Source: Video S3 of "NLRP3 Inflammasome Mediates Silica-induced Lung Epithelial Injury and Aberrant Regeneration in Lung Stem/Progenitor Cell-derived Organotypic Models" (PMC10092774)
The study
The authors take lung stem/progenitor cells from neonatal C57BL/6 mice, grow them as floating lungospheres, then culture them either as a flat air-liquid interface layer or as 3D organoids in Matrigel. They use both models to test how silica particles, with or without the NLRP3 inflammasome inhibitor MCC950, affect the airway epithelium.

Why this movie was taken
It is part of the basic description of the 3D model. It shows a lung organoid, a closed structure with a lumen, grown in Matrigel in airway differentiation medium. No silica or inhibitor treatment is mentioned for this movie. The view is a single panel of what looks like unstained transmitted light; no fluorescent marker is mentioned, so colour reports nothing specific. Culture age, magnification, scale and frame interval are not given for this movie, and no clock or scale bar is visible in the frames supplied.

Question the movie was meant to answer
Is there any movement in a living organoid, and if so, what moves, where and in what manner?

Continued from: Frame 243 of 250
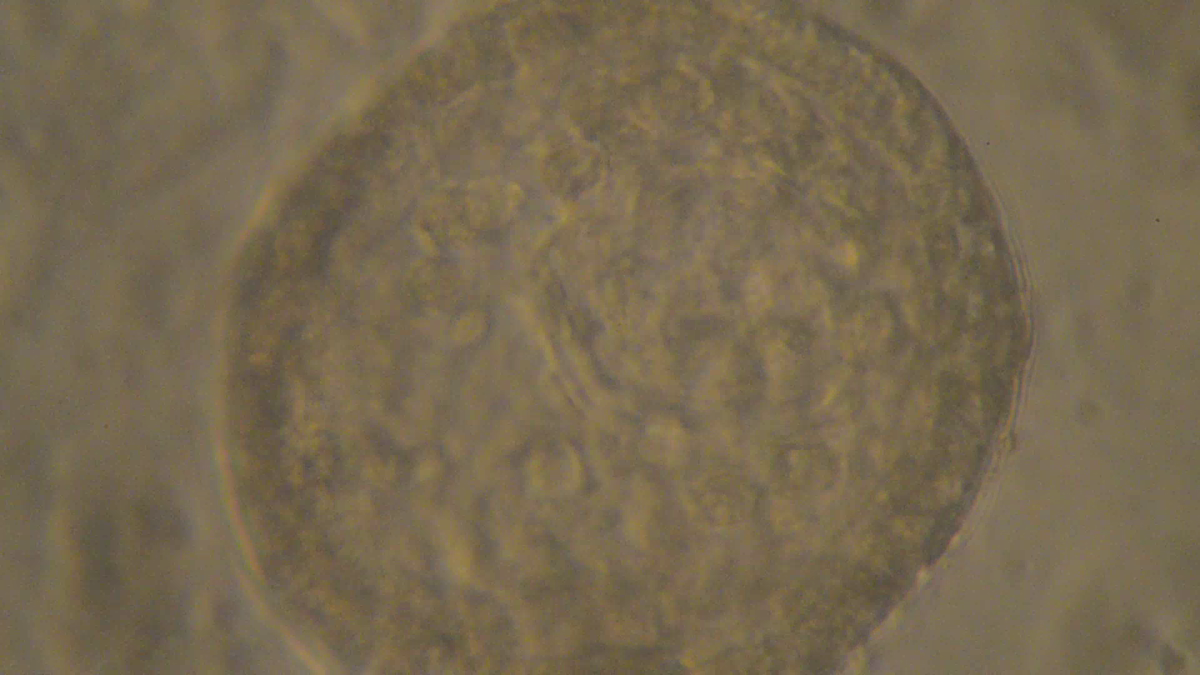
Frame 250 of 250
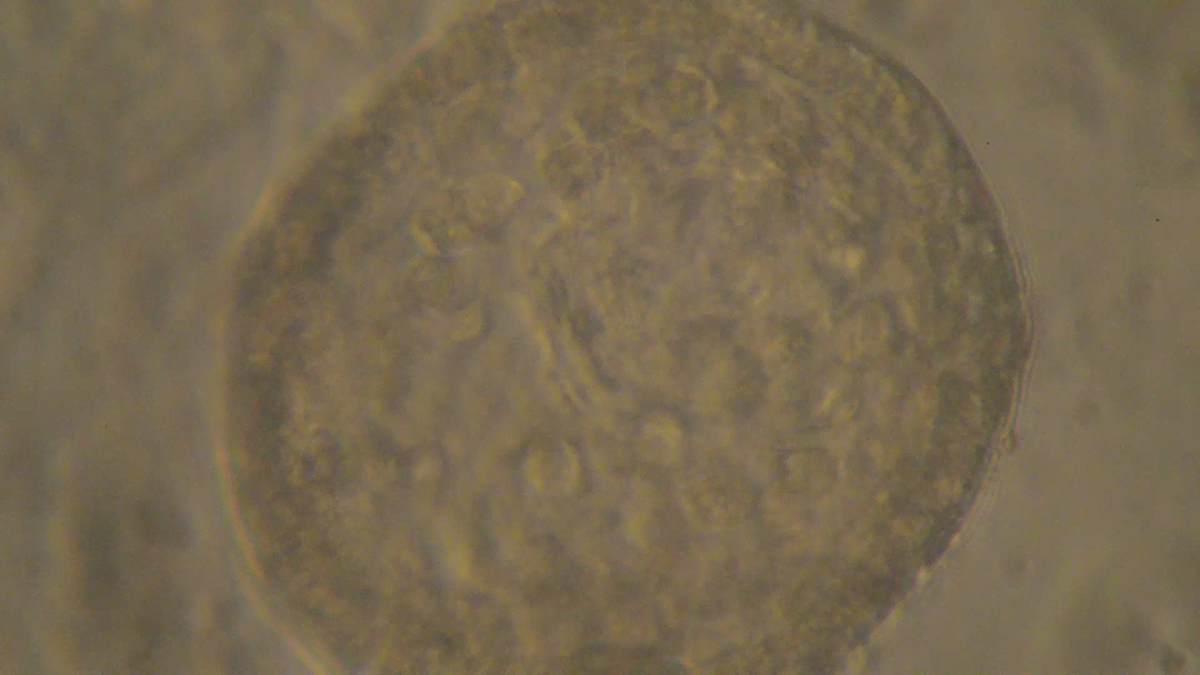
The organoid ends with its contents still turning clockwise inside a stationary wall. In this short interval, rounded outlines return under the upper wall and move toward the side wall, the body beyond the border's lower end sharpens into a ring while edging toward the far side, and a shaded body nearer the side wall descends. The border's lower side keeps its parallel lines and place.

Over the whole movie, the outer wall neither moves nor changes sharpness, while the inner bodies circulate in one direction throughout, individual bodies covering roughly 25–40° while they can be followed. Their fading and sharpening are therefore best explained by depth and tilt along the way. Across many frames, one small spot at the inner edge of the wall, on the side opposite the off-centre mass, also flickers regularly, about once every 2.3 frames. It does so at nearly the same frequency in both halves of the movie, which is probably a patch of beating cilia. Cilia are not resolved, and without a frame interval the beat rate cannot be given.

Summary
The organoid is a closed airway epithelium whose contents circulate inside a wall that does not move. From frame 1 to 250, cell-sized bodies and streaky material turn slowly clockwise as viewed: up the far side, along under the upper wall, down beside the side wall and back along the bottom. The direction is the same in every interval. One pale body climbs the far side by about two of its own widths, roughly 35°, by frame 189. Opposite it, a body below the upper wall descends through a similar angle by about frame 148, when its outline is lost, and a third descends about 25° by frame 135.

The rim keeps its position and sharpness throughout, so bodies that fade and sharpen are probably changing depth or tilt as they circulate, not being refocused. The contents are not rigid: outlines deform, and late in the movie one edge of the central area stays still while cells move around it.

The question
Yes, there is movement. The luminal contents, cells and probably mucus, turn steadily and in one direction inside a stationary epithelium. Opposite bodies move in opposite directions, and the wall is fixed, which excludes stage drift, whole-organoid rotation and focus change as the cause.

Ciliary stirring is the likeliest driver. The legend of this video says that vigorously beating cilia propel mucus globules in the closed lumen. In healthy human airway organoids, coordinated beating gives a directional mucus spin, and immotile or uncoordinated cilia give none (PMC8647008). In this movie, individual cilia are not resolved, but one small spot at the inner edge of the wall flickers regularly, about once every 2.3 frames, as a beating patch would. In the paper's 2D movie of beating cilia, similar spots flicker at a similar rate per frame. Collective migration of an inner cell layer is a weaker alternative. Without a frame interval or scale, neither speed nor beat rate can be given, and the true beat could be faster than the flicker.

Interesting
1. The contents turn the same way throughout. This could mean that the cilia share a net beating direction, so that a closed epithelium with no airway axis still acquires coordinated polarity. I am confident of the turning and less sure of its cause. Track beads injected into the lumen, image cilia at high speed, and test whether inhibiting dynein stops the spin.

2. The bright knot at the strand's upper end climbs with the flow from about frame 86 to 148, yet the lower edge of the central border hardly moves from about frame 202 to 250. They may be different structures, or one elastic mucus strand that is carried and then held. My confidence is low on identity. Stain mucins, actin and a tight-junction protein, then take optical sections.

3. Many circulating bodies are rounded and cell-sized, and some are packed with shared borders. They may be shed cells trapped in mucus because a closed lumen cannot clear them, or an inner cell layer still attached. My confidence is low. Use live membrane and nuclear labels with a viability dye to test attachment and survival.

4. The flickering spot is the only one that stands out clearly. Ciliated cells may be sparse, or others may lie out of focus or below what this video quality can show. High-speed imaging of the wall, with acetylated tubulin staining afterwards, would tell.

